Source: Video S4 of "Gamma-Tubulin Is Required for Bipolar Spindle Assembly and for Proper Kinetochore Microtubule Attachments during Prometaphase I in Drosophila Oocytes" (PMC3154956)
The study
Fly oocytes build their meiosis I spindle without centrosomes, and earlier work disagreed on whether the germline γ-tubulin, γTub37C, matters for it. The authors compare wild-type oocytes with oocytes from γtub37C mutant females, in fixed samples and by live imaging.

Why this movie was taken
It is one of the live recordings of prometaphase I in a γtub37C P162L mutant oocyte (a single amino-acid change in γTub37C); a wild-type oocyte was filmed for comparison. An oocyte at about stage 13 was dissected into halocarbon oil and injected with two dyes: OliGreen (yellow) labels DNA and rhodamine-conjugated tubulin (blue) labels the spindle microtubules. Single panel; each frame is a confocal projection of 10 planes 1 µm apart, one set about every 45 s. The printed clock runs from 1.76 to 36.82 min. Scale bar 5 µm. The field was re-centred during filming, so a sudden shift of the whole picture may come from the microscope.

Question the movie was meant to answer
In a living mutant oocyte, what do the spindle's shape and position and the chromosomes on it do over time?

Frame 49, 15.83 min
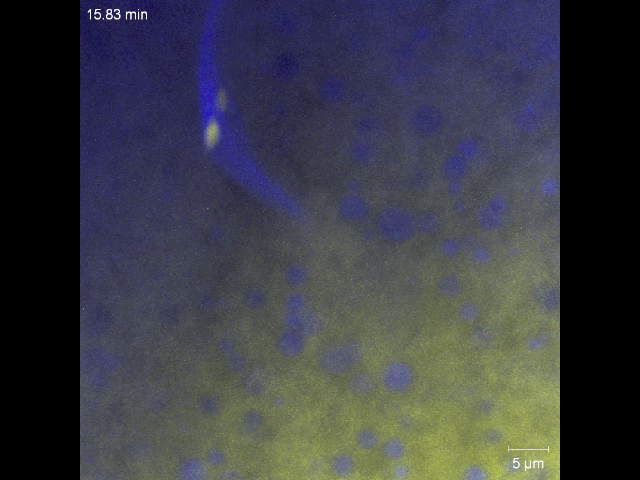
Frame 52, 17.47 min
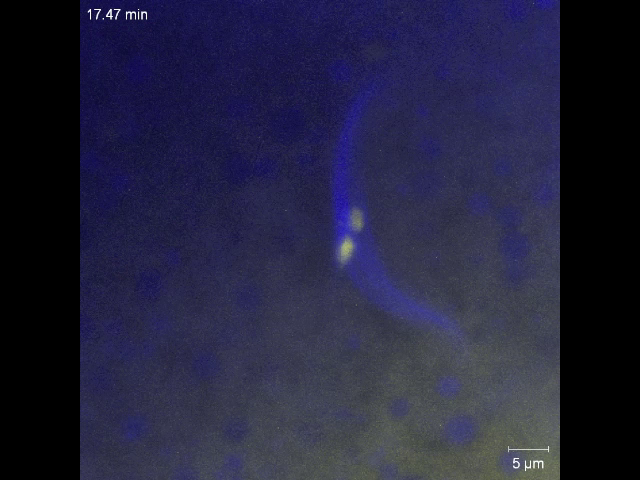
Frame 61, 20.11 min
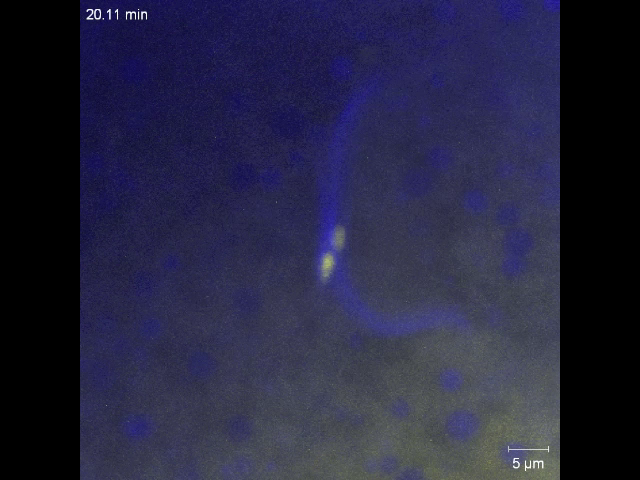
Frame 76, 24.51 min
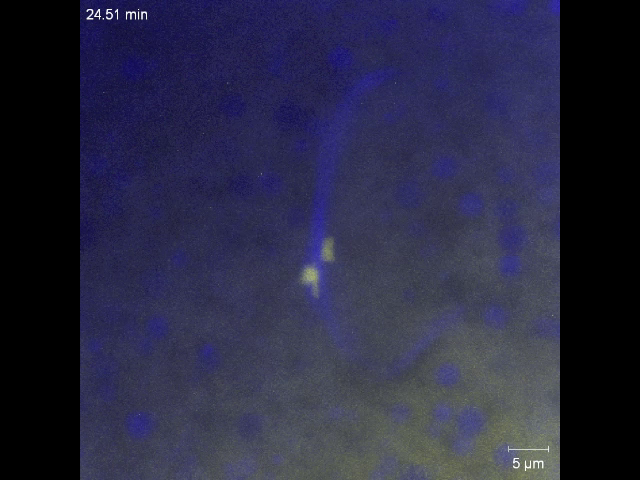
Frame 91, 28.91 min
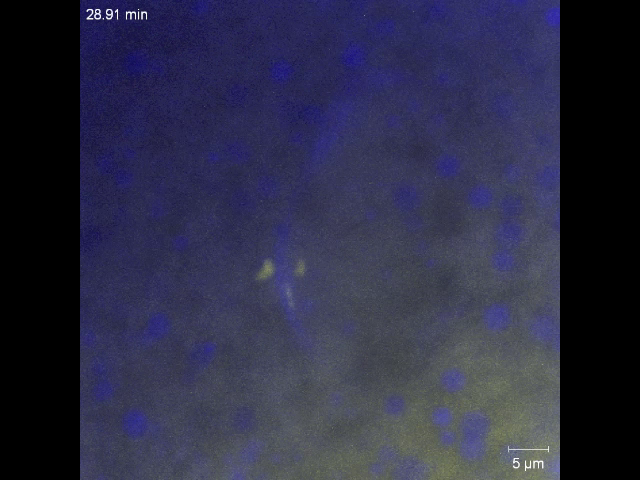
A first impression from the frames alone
Spindle buckles like a lengthening filament between restrained ends. Seen: the middle of the bow and the bottom of the hooked arm move several micrometres while the arm tips move about 1–2 µm and most droplets about 1 µm or less; the visible arc grows as curvature deepens. The same combination of lengthening and bending appeared earlier (frames 13–27) in the long half. Inference: microtubule growth or sliding puts the bundle under compression, and something holds the ends (cortex, yolk, entanglement or viscous drag). Unfocused poles could leave growth unbalanced by pole-based depolymerisation. Some of the apparent tip restraint may only mark where the arms leave the stack.

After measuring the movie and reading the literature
Mutant egg spindle looks longer and more bent
In one living mutant fly egg, the visible part of the chromosome-carrying spindle grew by about half in seven minutes while its visible ends stayed about 30 micrometres apart, so it bent sideways; whether the whole spindle grew, or hidden parts slid into view, could not be tested.

What could not be tested comes first. The movie is a projection, so true spindle length, the position of its real ends, sliding and compression are all untested. The finding rests on one oocyte, with no repeat in the other three movies.

Within that oocyte, the visible spindle does lengthen as it bends, in 2 of 2 episodes. Between frames 52 and 76 the contour rose at 8 of 8 steps, from 36.2 to 53.2 µm, while its visible ends stayed 29.5-31.2 µm apart. The hook moved up to 9 µm, the chromosomes 5.2 µm and the ends 2-3 µm. In frames 1-28 the long half rose from 31.7 to 57.7 µm, but its chord also grew by 10 µm, and it extended almost straight before it bent. A near-constant span is therefore seen in 1 of 2 episodes. Ends and droplets move more than the first reader said; droplet motion has a median of 1.5 and a maximum of 3.1 µm.

A tilting bow of fixed length cannot account for it, because a 9 µm stack could hide only about 4 µm of a simple arc. Flow is unlikely as the main cause: the hook swept 11 µm toward droplets that moved about 0.6 µm. Flow may add to the downward motion of the chromosomes, since several nearby droplets also moved down 2-3 µm.

The serious rival is hidden length. The lower half was nearly 58 µm long at frame 28. Its middle faded in place while its tail was still visible, and at frame 52 only 17.5 µm showed, ending near where the bundle had left the imaged depth. That end is probably an exit point, so restrained ends are not shown, and length sliding back into view could mimic growth. I put real extension with resisted bending at 45% and feeding-in at 40%.

Tubulin signal along the contour fell by a third as length rose, while whole-field brightness did not fall. This opposes net polymer growth and would fit thinning by sliding, but defocus is mixed in.

Wild type stays straight at 14-15 µm. The other traceable mutant movie has bowed bundles with a flat arc-to-chord ratio.

The paper describes this spindle as long, thin, mobile and thinning until it dissolves, without lengthening or buckling in what I read. U-bending of elongating worm oocyte spindles and over-long fly oocyte spindles are known. What is left as new is the measured coupling of visible lengthening and bending in a single fly oocyte.

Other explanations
1) Hidden length fed into the imaged depth through nearly fixed exit points, total length constant: 40%. For: the hidden lower reserve is documented; the upper arm left the field earlier. Against: in frames 1-28 a tail was in view while the half nearly doubled, but that dim tail may also be an exit point. Not excluded.

2) Bulk flow: 7% as the main cause. For: droplets move up to 3.1 µm, and several near the bow, inside and outside, move down by 2-3 µm, which matches much of the chromosomes' downward component (239 to 271 px, 3.9 µm). So flow may contribute to that. Against: the bow also moved left by 5.7 µm while the two droplets on its left moved slightly right (+0.6, +0.9 µm), and the two below the hook moved about 0.6 µm against 11 µm. Droplets may lie at another depth.

3) Tilt of a fixed-length bow: 4%; limited to about 4 µm for a there-and-back arc, unless it zigzags in z more than four times.

4) Lateral pulling on the middle, stretching the bundle: 4%. Predicts the thinning; not excluded. The two-bend shape at frames 16-28 fits it less well.

Net microtubule growth as the source of length: not supported by falling signal, but not strictly excluded because of defocus.

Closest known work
Nearest: PMC10775986 (opened by keyword). Worm oocytes lacking pairs of crosslinkers have anaphase spindles that elongate faster and bend into a U or break, partly myosin-dependent; pulling of both poles is suggested. Same: elongation with U-bending in an acentrosomal meiotic spindle. Differs: worm, anaphase, crosslinkers, cortical forces.

PMC4154291 (opened by keyword). KLP10A loss in fly oocytes gives elongated, misshapen, frayed and mispositioned meiosis I spindles, some with a long pole reaching the cortex. Same: over-long, mispositioned fly oocyte spindle. Differs: gene; no minute-scale lengthening with bending in the passages read.

PMC3022845 (opened by keyword): live γTub37C in fly oocytes; nothing on bending found by keyword.

PMC3154956 (source, opened): thinning, motion and dissolution of this same spindle.

Left as new: only a measurement, in one fly oocyte, that visible contour lengthens while bending deepens, with the bend moving more than the visible ends. Not opened, seen in search only: PMC4657045, microtubule buckling in vitro.

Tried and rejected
Tilt of a constant-length bow as a full account: bounded by the 9 µm stack. Bulk flow as the main cause: opposed by droplets near the hook, though it may supply part of the downward motion. First droplet tracking included points on the spindle, replaced by forward-backward tracks. S3 as a repeat: arc/chord flat. Aligning frames 49 and 52 to test for a focus change: correlations only 0.47 and 0.45 (0.90 for the 46-49 control) and inconsistent shifts, so nothing measured is carried across the cut. Contour values from frame 79 on are not relied on; at frame 88 the trace shortens to 59.5 µm from 61.7 at 85. First S1 measurement was broken and redone. Signal fall as pure bleaching or pure thinning: not separable from defocus. My earlier statement that droplets on the left moved "down rather than with the bow" was too strong and is corrected: the bow also moved down.

